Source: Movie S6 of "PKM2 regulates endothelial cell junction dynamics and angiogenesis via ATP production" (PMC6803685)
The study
The authors silence or inhibit the glycolytic enzyme PKM2 in endothelial cells, in culture and in mouse retina, and test what this does to cell-cell junctions, migration, vessel sprouting and local ATP.

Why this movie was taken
It is the vehicle-treated control with VEGF in a set of four live recordings (vehicle or the PKM2 inhibitor shikonin, each without or with VEGF). Human umbilical vein endothelial cells (HUVECs) carry VE-cadherin-EGFP by lentivirus; green shows this adhesion protein of endothelial cell-cell junctions. The cells received VEGF (50 ng/ml in the movie legend and methods; the main figure legend says 20 ng/ml). Single panel, confocal, 37 °C, one frame per minute, 15 frames. The printed clock is hh:mm and runs 00:00 to 00:14; whether 00:00 is the exact moment of VEGF addition is not stated. Scale bar 10 µm.

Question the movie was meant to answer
How do VE-cadherin and the contacts between neighbouring cells behave over time in VEGF-treated cells without the inhibitor?

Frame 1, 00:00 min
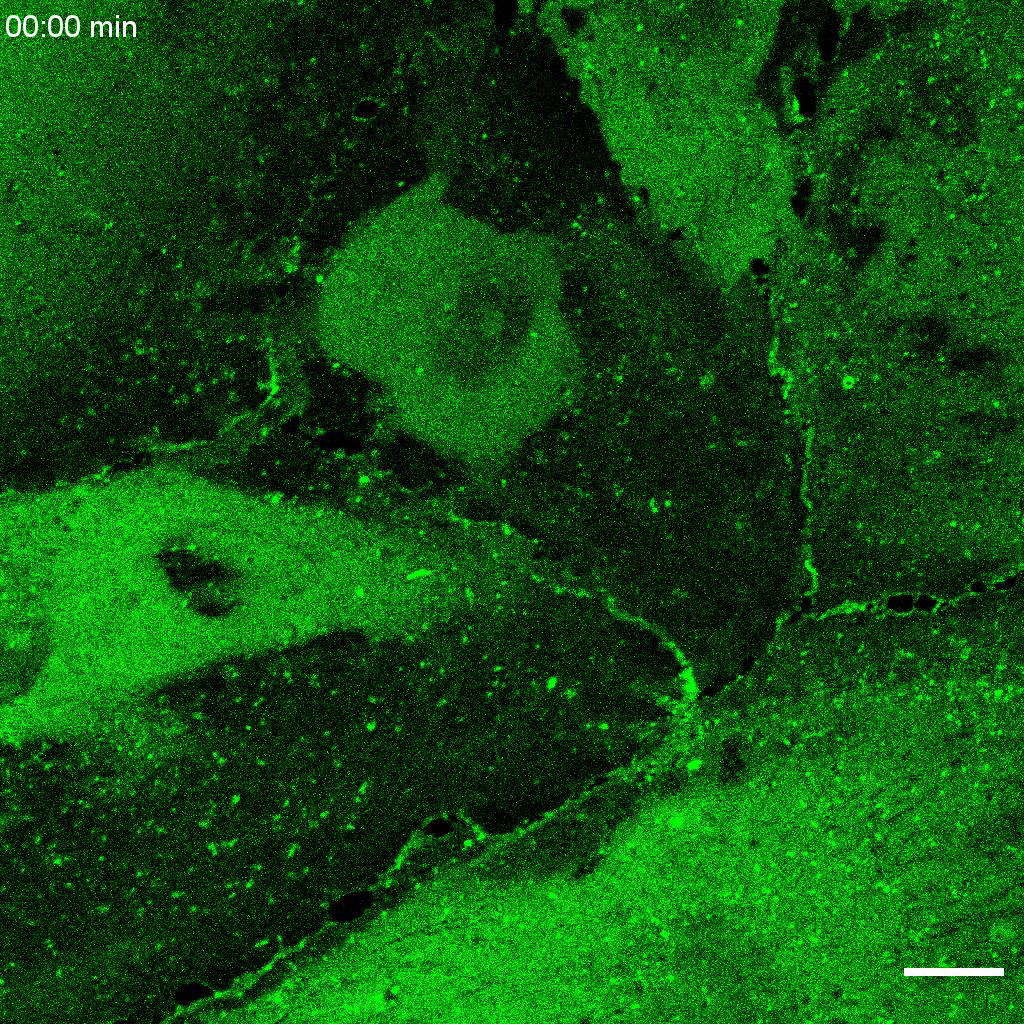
These human umbilical vein endothelial cells form a sheet held together by VE-cadherin, whose extracellular domains bind the same protein on the neighbouring cell while its tail connects through catenins to actin. Such junctions are known to be remodelled constantly: cadherin is endocytosed, recycled and redelivered while actomyosin pulls on the contact and actin-driven protrusions re-cover it. VEGF, through VEGFR2 and Src-family signalling, typically speeds cadherin internalisation, as shown in these cells (PMC3669046), and loosens contacts. The study asks whether this remodelling needs PKM2, which could supply ATP locally; this recording is the uninhibited, VEGF-treated reference.

At clock zero the sheet is joined but not tightly sealed. VE-cadherin forms thin, wavy, uneven lines, thickening where several cells meet near the centre and nearly fading out along other borders. Small dark ovals strung along several borders are probably intercellular gaps, with cadherin tracing the edges of some. On the left, the junction above the brightest cell is broken into short segments. Puncta scattered through the cells are probably cadherin-carrying vesicles, though a still cannot tell uptake from delivery. Diffuse signal differs greatly between cells, probably reflecting uneven lentiviral expression and cell thickness. The untreated vehicle recording shows these same cells and ends in nearly this state, with gaps on the right-hand and lower borders and the left junction already broken, so the sheet was probably leaky before VEGF.

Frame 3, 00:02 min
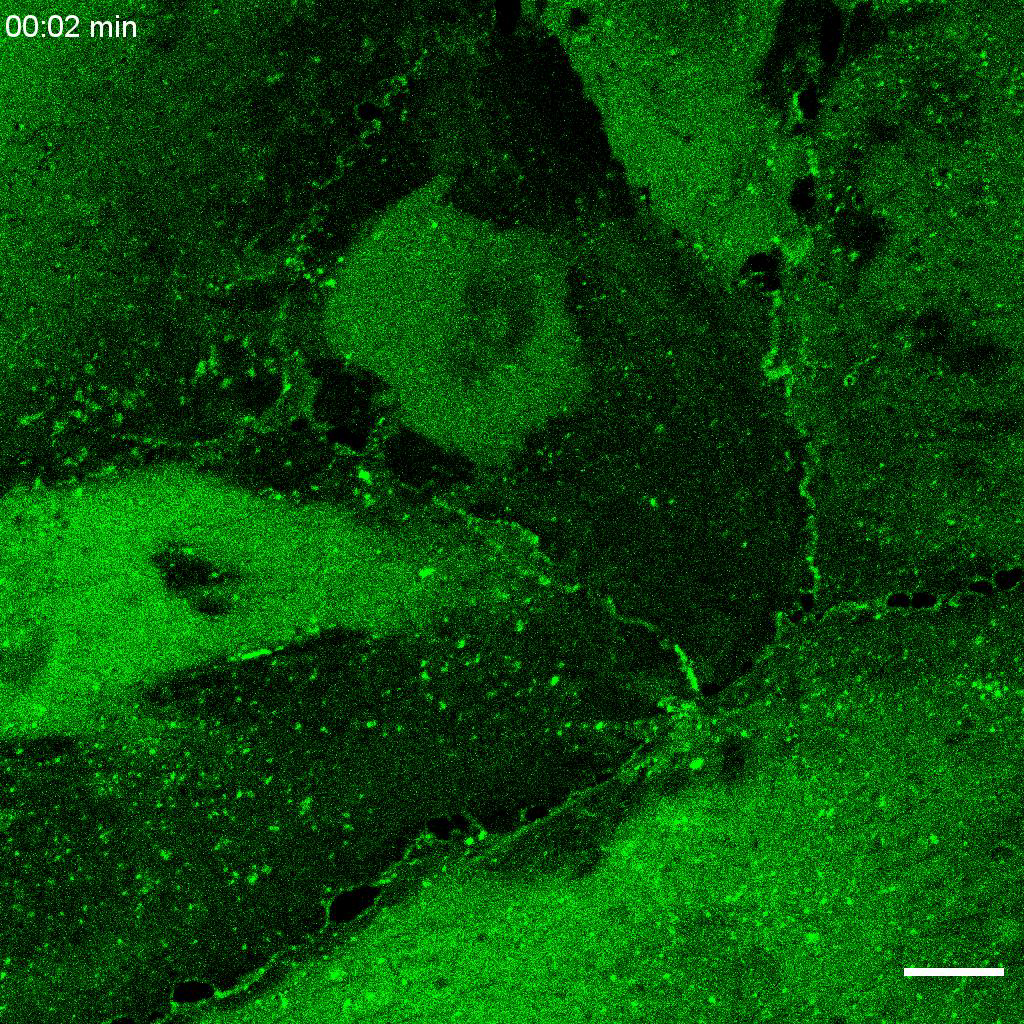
The contacts are loosening unevenly within two minutes, while cadherin keeps rearranging along them. Gaps widen at several separate borders: the one beneath the tapered upper cell enlarges, the lower border's gap becomes a small chain with a new opening beside it, and the openings on the right-hand border grow. Actomyosin tension probably pulls membranes apart where cadherin bonds are sparse, while the remaining cadherin around and between the holes keeps the cells attached.

Above the brightest cell, the VE-cadherin line breaks down further into fragments as puncta become more numerous in the adjoining cell. Internalisation is a plausible cause, but no punctum can be followed off the junction, and a slight focus shift could also reveal vesicles. Loss is not uniform: near the central meeting point a short segment stays dense while its neighbour thins, the contact farther along spreads into a mesh, and a cadherin-rich streak appears along the brightest cell's lower edge, probably a new cluster. VEGF could drive this, but this recording alone cannot show it.

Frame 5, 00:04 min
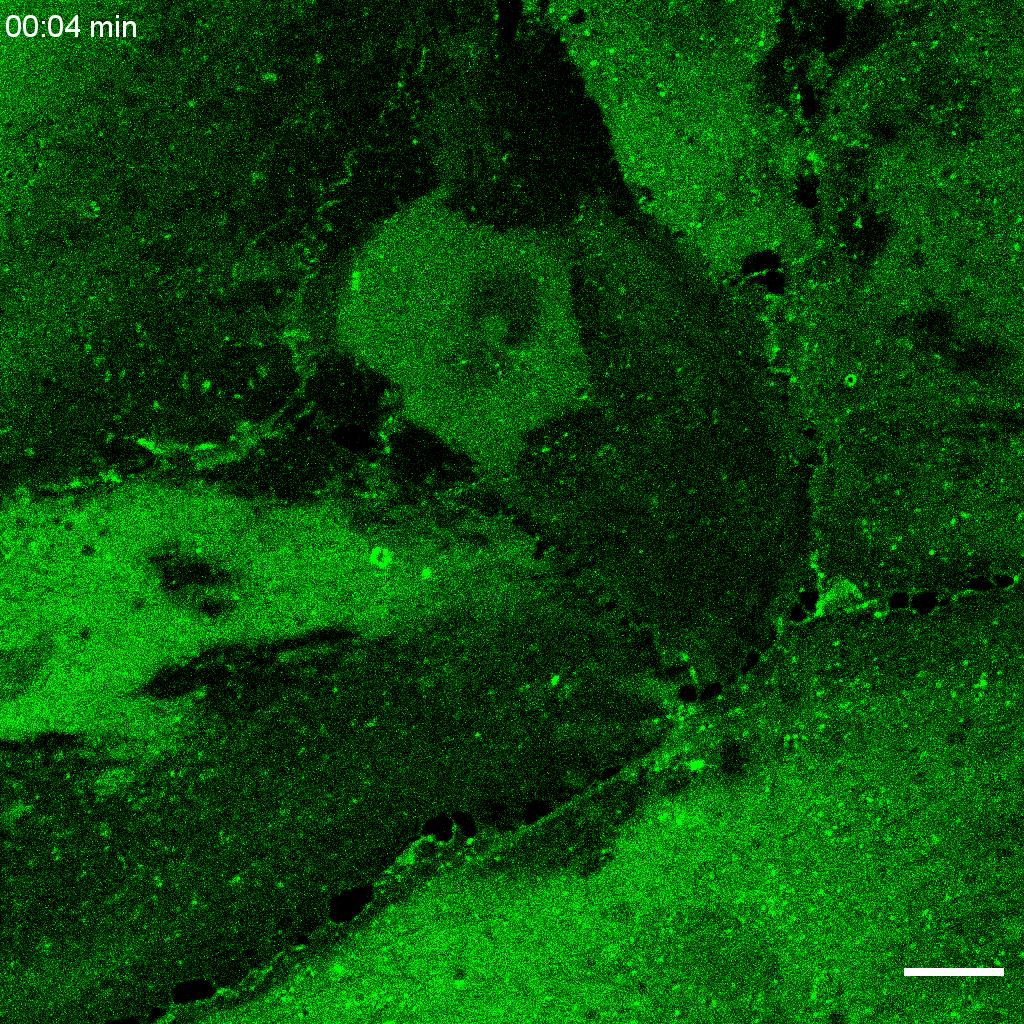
VE-cadherin is still being redistributed, with contacts opening in one place while adhesion gathers in another. At the central meeting point, the dense segment persists for a minute, then shrinks to a remnant as a new gap opens at its foot beside a small slit that was already there, and the adjoining contact fades to a faint line. Probably cadherin bonds there thin until tension separates the membranes. The larger gaps on the lower border barely change, so opening is local.

Above the brightest cell, by contrast, fragments give way to a more continuous, branching arc, and a cadherin-rich patch builds at the right-hand corner, although small gaps also enlarge at that corner's inner edge. Overlapping protrusions could be forming new adhesions there, as in other endothelial sheets. The streak on the brightest cell's lower edge has vanished, so it was not a lasting cluster.

Puncta become scarcer in the lower cell, but changed nuclear detail suggests a focus shift, which could also exaggerate junction fading. A ring about 2 µm wide in the brightest cell may be an enlarged endosome or macropinosome; its origin is unseen.

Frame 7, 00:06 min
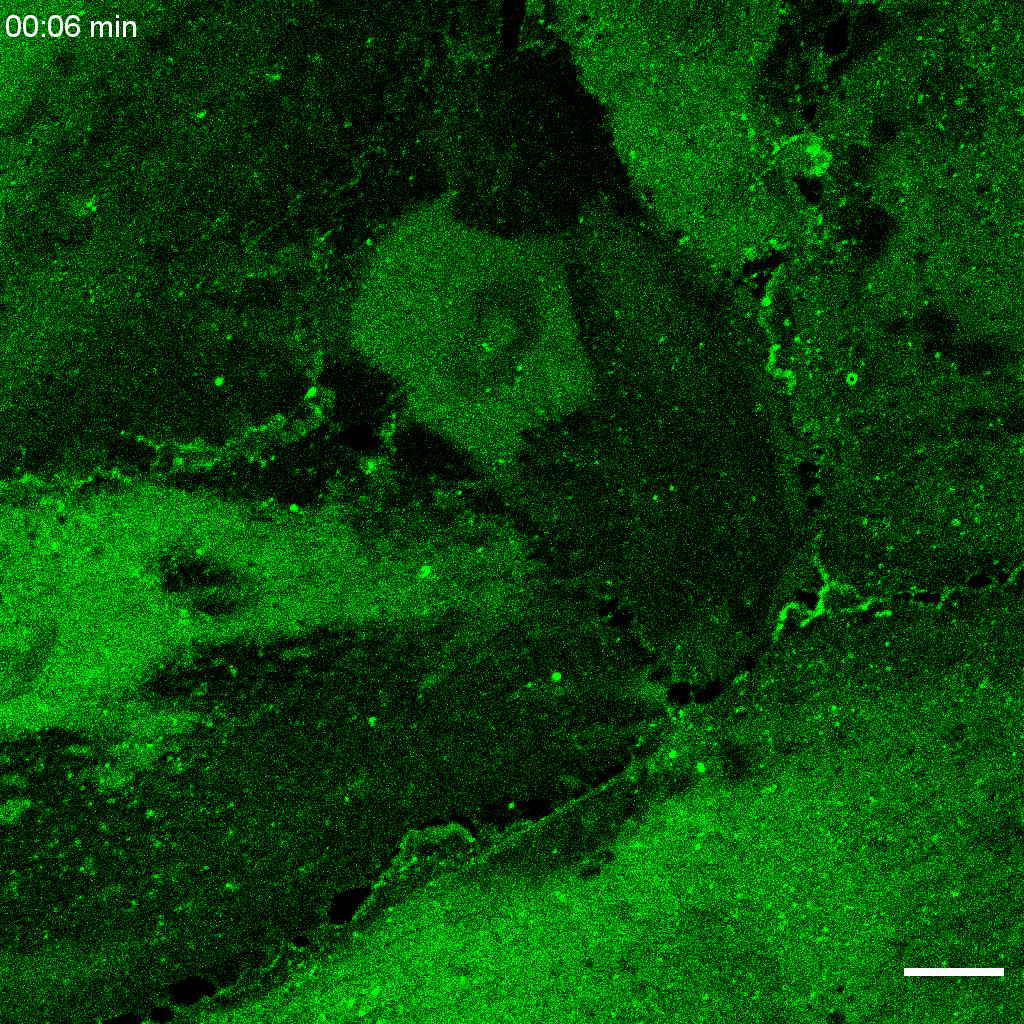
Several contacts now reseal, so the loosening seen earlier is at least partly reversible under VEGF. On the lower border, the paired gaps are still open at minute 5, but a minute later a VE-cadherin-lined arc occupies their place. The hole beneath the tapered cell narrows to a slit as the broken contact below it becomes a continuous wavy line, and a dense cadherin patch grows on that cell's right side, just above another hole that is still open. Along the right-hand border, the gaps shrink over both minutes while the corner patch resolves into a branched junction. Actin-driven membrane probably spreads across such holes and lets cadherin re-engage, as in junction-associated lamellipodia of other endothelial sheets, though actin is unlabelled and a focus shift could contribute.

Opening continues elsewhere: the two gaps at the central meeting point roughly double in area, new gaps appear on the central border and partway up the right-hand contact, and the larger lower gaps persist. Above the brightest cell, the arc broadens into a mesh, then thins and becomes more granular. That cell's ring is gone by minute 5, while a smaller ring in the right-hand cell persists; fusion, collapse or movement out of focus could explain the loss.

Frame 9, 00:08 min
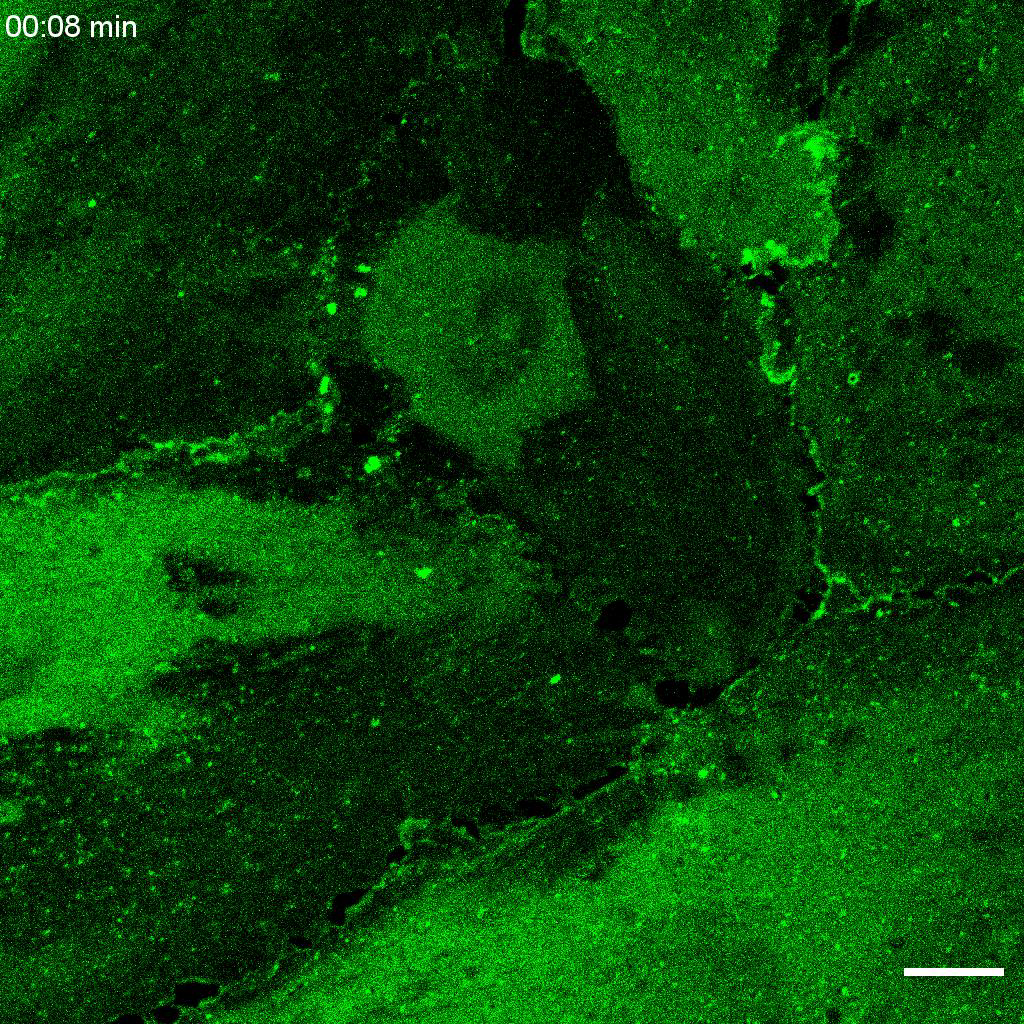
Resealing and opening now proceed side by side, probably because each contact has its own balance of adhesion, membrane protrusion and tension. The tapered upper cell pushes its right edge forward by roughly 3 µm: the hole beside its cadherin patch is covered within a minute, and VE-cadherin then gathers into a dense, nearly continuous rim along the advancing edge, although a gap remains beneath its tip. This looks like a VE-cadherin plaque, which in other HUVEC sheets forms where an actin-driven junctional lamellipodium overlaps the neighbour (PMC5738342); actin is not labelled here. Along the right-hand contact, the lower gap enlarges and then stops growing as a cadherin line reaches toward the corner. Above the brightest cell, the granular mesh consolidates into a longer, wavy junction.

Elsewhere, neighbouring holes coalesce: the central cluster becomes one rounded gap about 3 µm wide, and the pair below it largely joins. The arc on the lower border loses its continuity and gaps reappear beside it, so that repair was short-lived; another slit opens farther along. Large puncta appear beside the contact to the left of the rounded central cell body at minute 8, possibly cadherin clusters or vesicles, though a focus shift could reveal them too.

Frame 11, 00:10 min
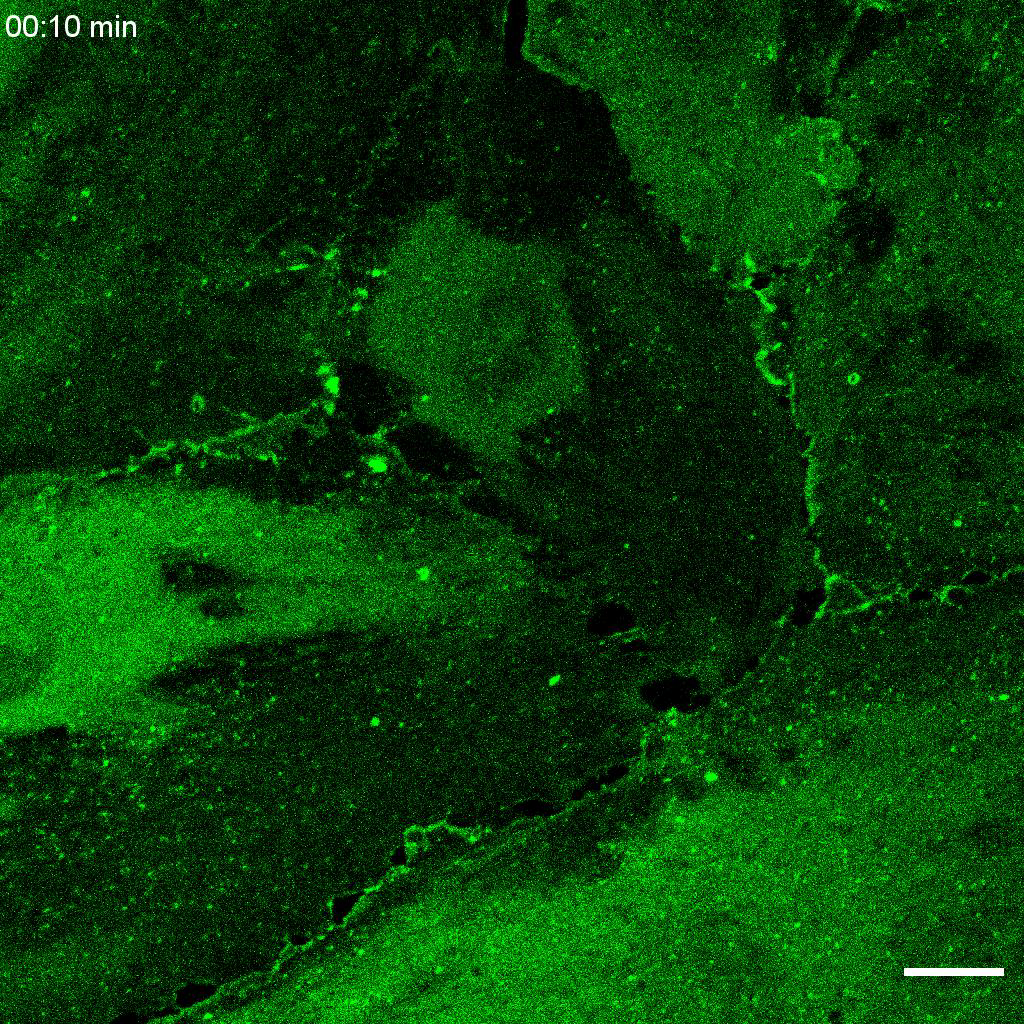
VE-cadherin accumulation and membrane advance now come apart at the tapered cell. Its dense rim splits into patches by minute 9 and has largely dispersed by minute 10, yet the edge holds its new ground and bulges a further 1 to 1.5 µm toward the right-hand neighbour. The covered hole therefore stays closed without a dense line of cadherin. A plaque spreading out or being remodelled in overlapping membrane would fit; endocytosis or a focus change could also explain the loss. The gap beneath widens, then narrows as a short cadherin strand crosses its side.

Repair succeeds elsewhere: the lower gap on the right-hand contact shrinks beside a thicker cadherin line, and the lower border's arc, still broken at minute 9, becomes continuous again. Nearby, the long slit divides into small holes, probably through new membrane bridges.

The large openings keep growing. The upper central gap reaches nearly 5 µm and the lower one nearly 7 µm, while the small gaps at the right-hand corner merge into a single hole about 4.5 µm long, although cadherin still lines its outer side. Tension probably exceeds adhesion where these cells meet. The ring in the right-hand cell persists, consistent with a longer-lived endosome.

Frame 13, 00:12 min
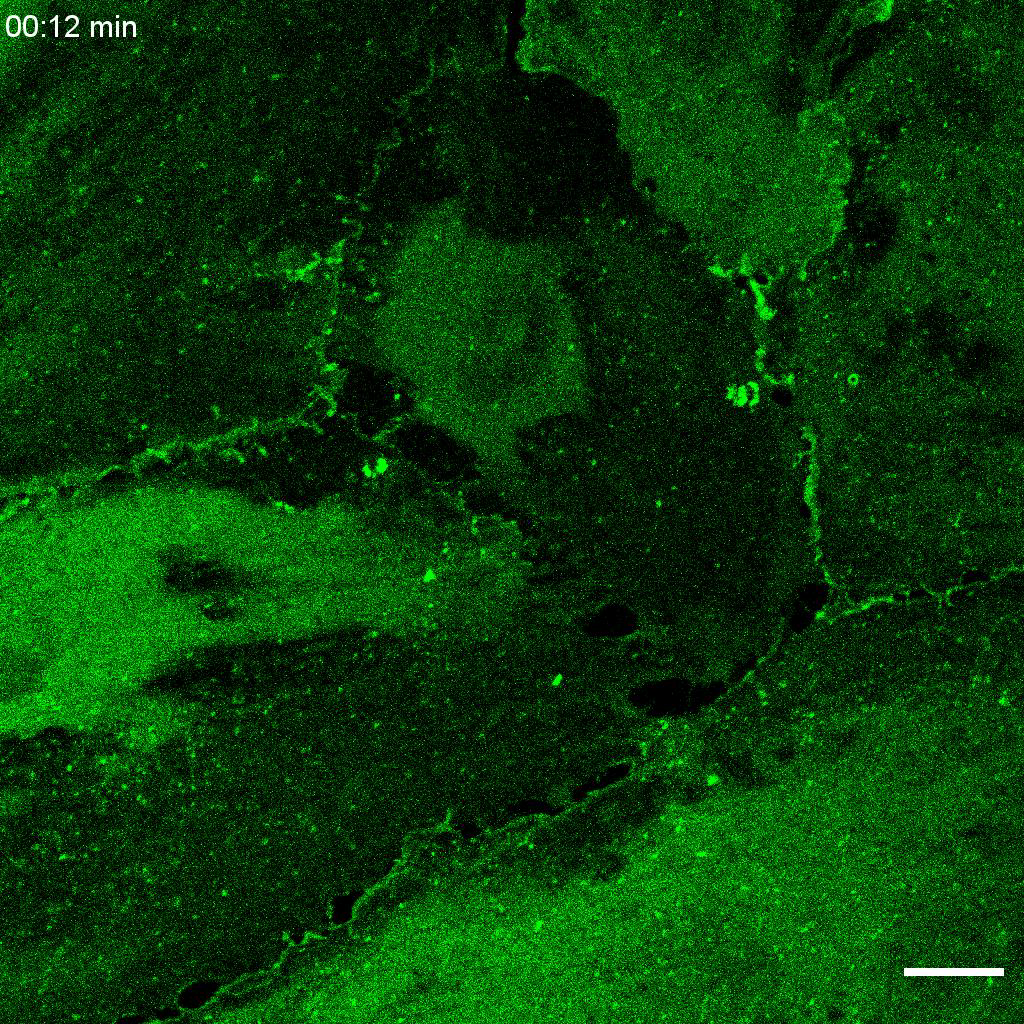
Cadherin is being drawn into orderly junctions at some contacts while others keep separating. The double-stranded mesh above the brightest cell tightens into one nearly continuous VE-cadherin line, and the contact to the left of the rounded cell body emerges as a line from scattered puncta. Clustering or delivery could explain this, though a focus shift could also reveal that line. On the right-hand border, the small gaps narrow as the corner's branches collapse into a single line.

Just inside that same corner the hole grows to nearly 6 µm long, so cadherin is tightening between two of the cells while the third pulls away or withdraws. The lower central gap lengthens at both ends and merges with a slit, reaching about 10 µm. VE-cadherin lines one rim of the upper central gap at minute 11 but has faded by minute 12, and the gap stays open. Along the lower border, the small holes rejoin, so any bridges there were short-lived.

Beneath the tapered cell, puncta appear beside the junction at minute 11 and become a cluster of rings by minute 12, as the adjacent cadherin loop disappears, the line breaks and a small hole opens. This is the best hint yet of junctional internalisation, but no transfer is seen, and folded membrane could look similar.

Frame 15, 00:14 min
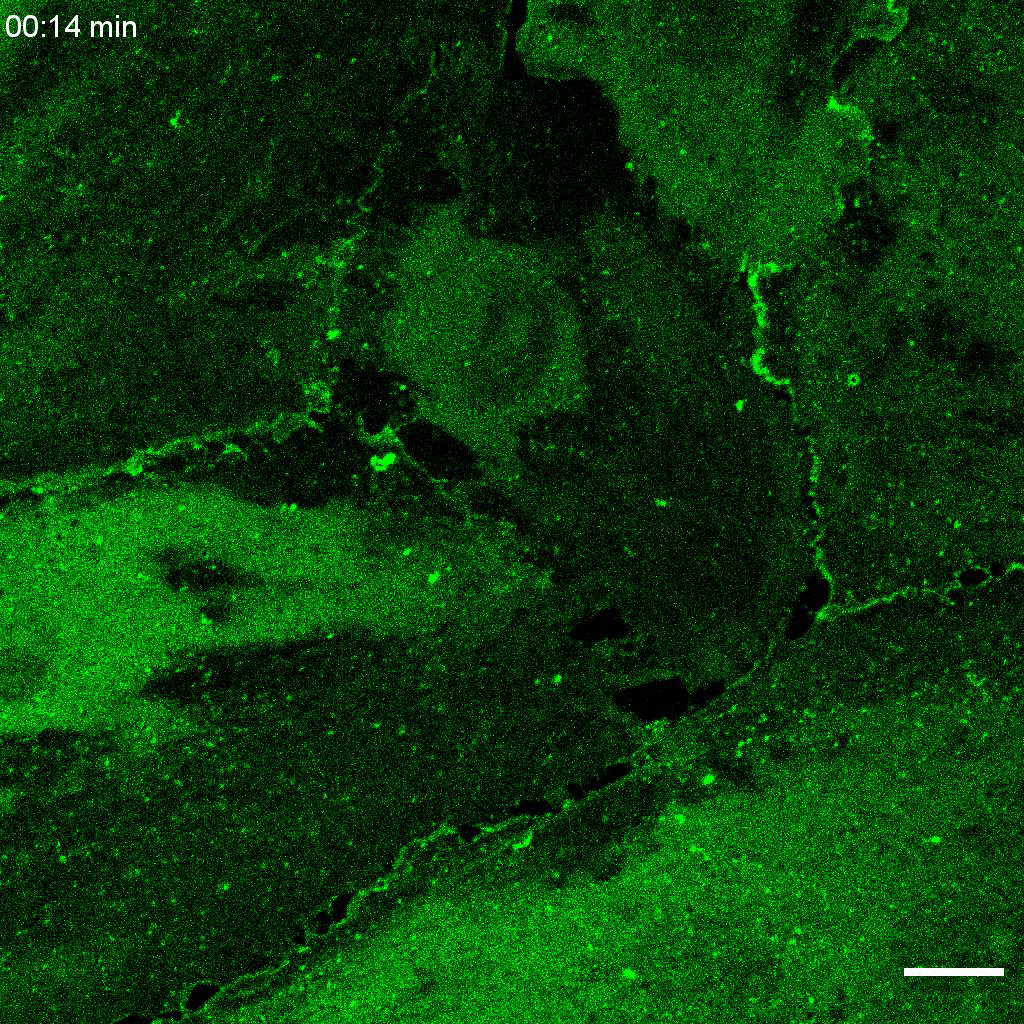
Contacts continue to exchange states to the end, and the clearest repair is at the break beneath the tapered cell. VE-cadherin first thickens along the broken line, then by minute 14 a thin strand joins it to the contact below as the small hole nearly closes. The ring cluster meanwhile condenses into one patch, then a small punctum. Vesicle fusion, cadherin recycling or a focus change could explain this, but no return to the junction is seen. That cell's right edge advances about 2 µm farther over its neighbour, probably by protrusion; a new cadherin rim lines it at minute 13 and is reduced to its upper corner a minute later, a second brief accumulation on a moving edge.

The large central gaps persist, though a narrow bridge redivides the lower one, and the hole at the right-hand corner lengthens to about 7 µm. Small holes reopen along the right-hand border and multiply on the lower border. The contact left of the rounded cell body becomes punctate again, and the junction above the brightest cell loosens into strands, so the order I described at minute 12 was short-lived.

Over 14 minutes, these cells remodel contacts within minutes without the sheet coming apart. In the vehicle recording of the same cells, the central contact and corner did not open like this, which fits an effect of VEGF, although time and focus also differ between the two recordings.

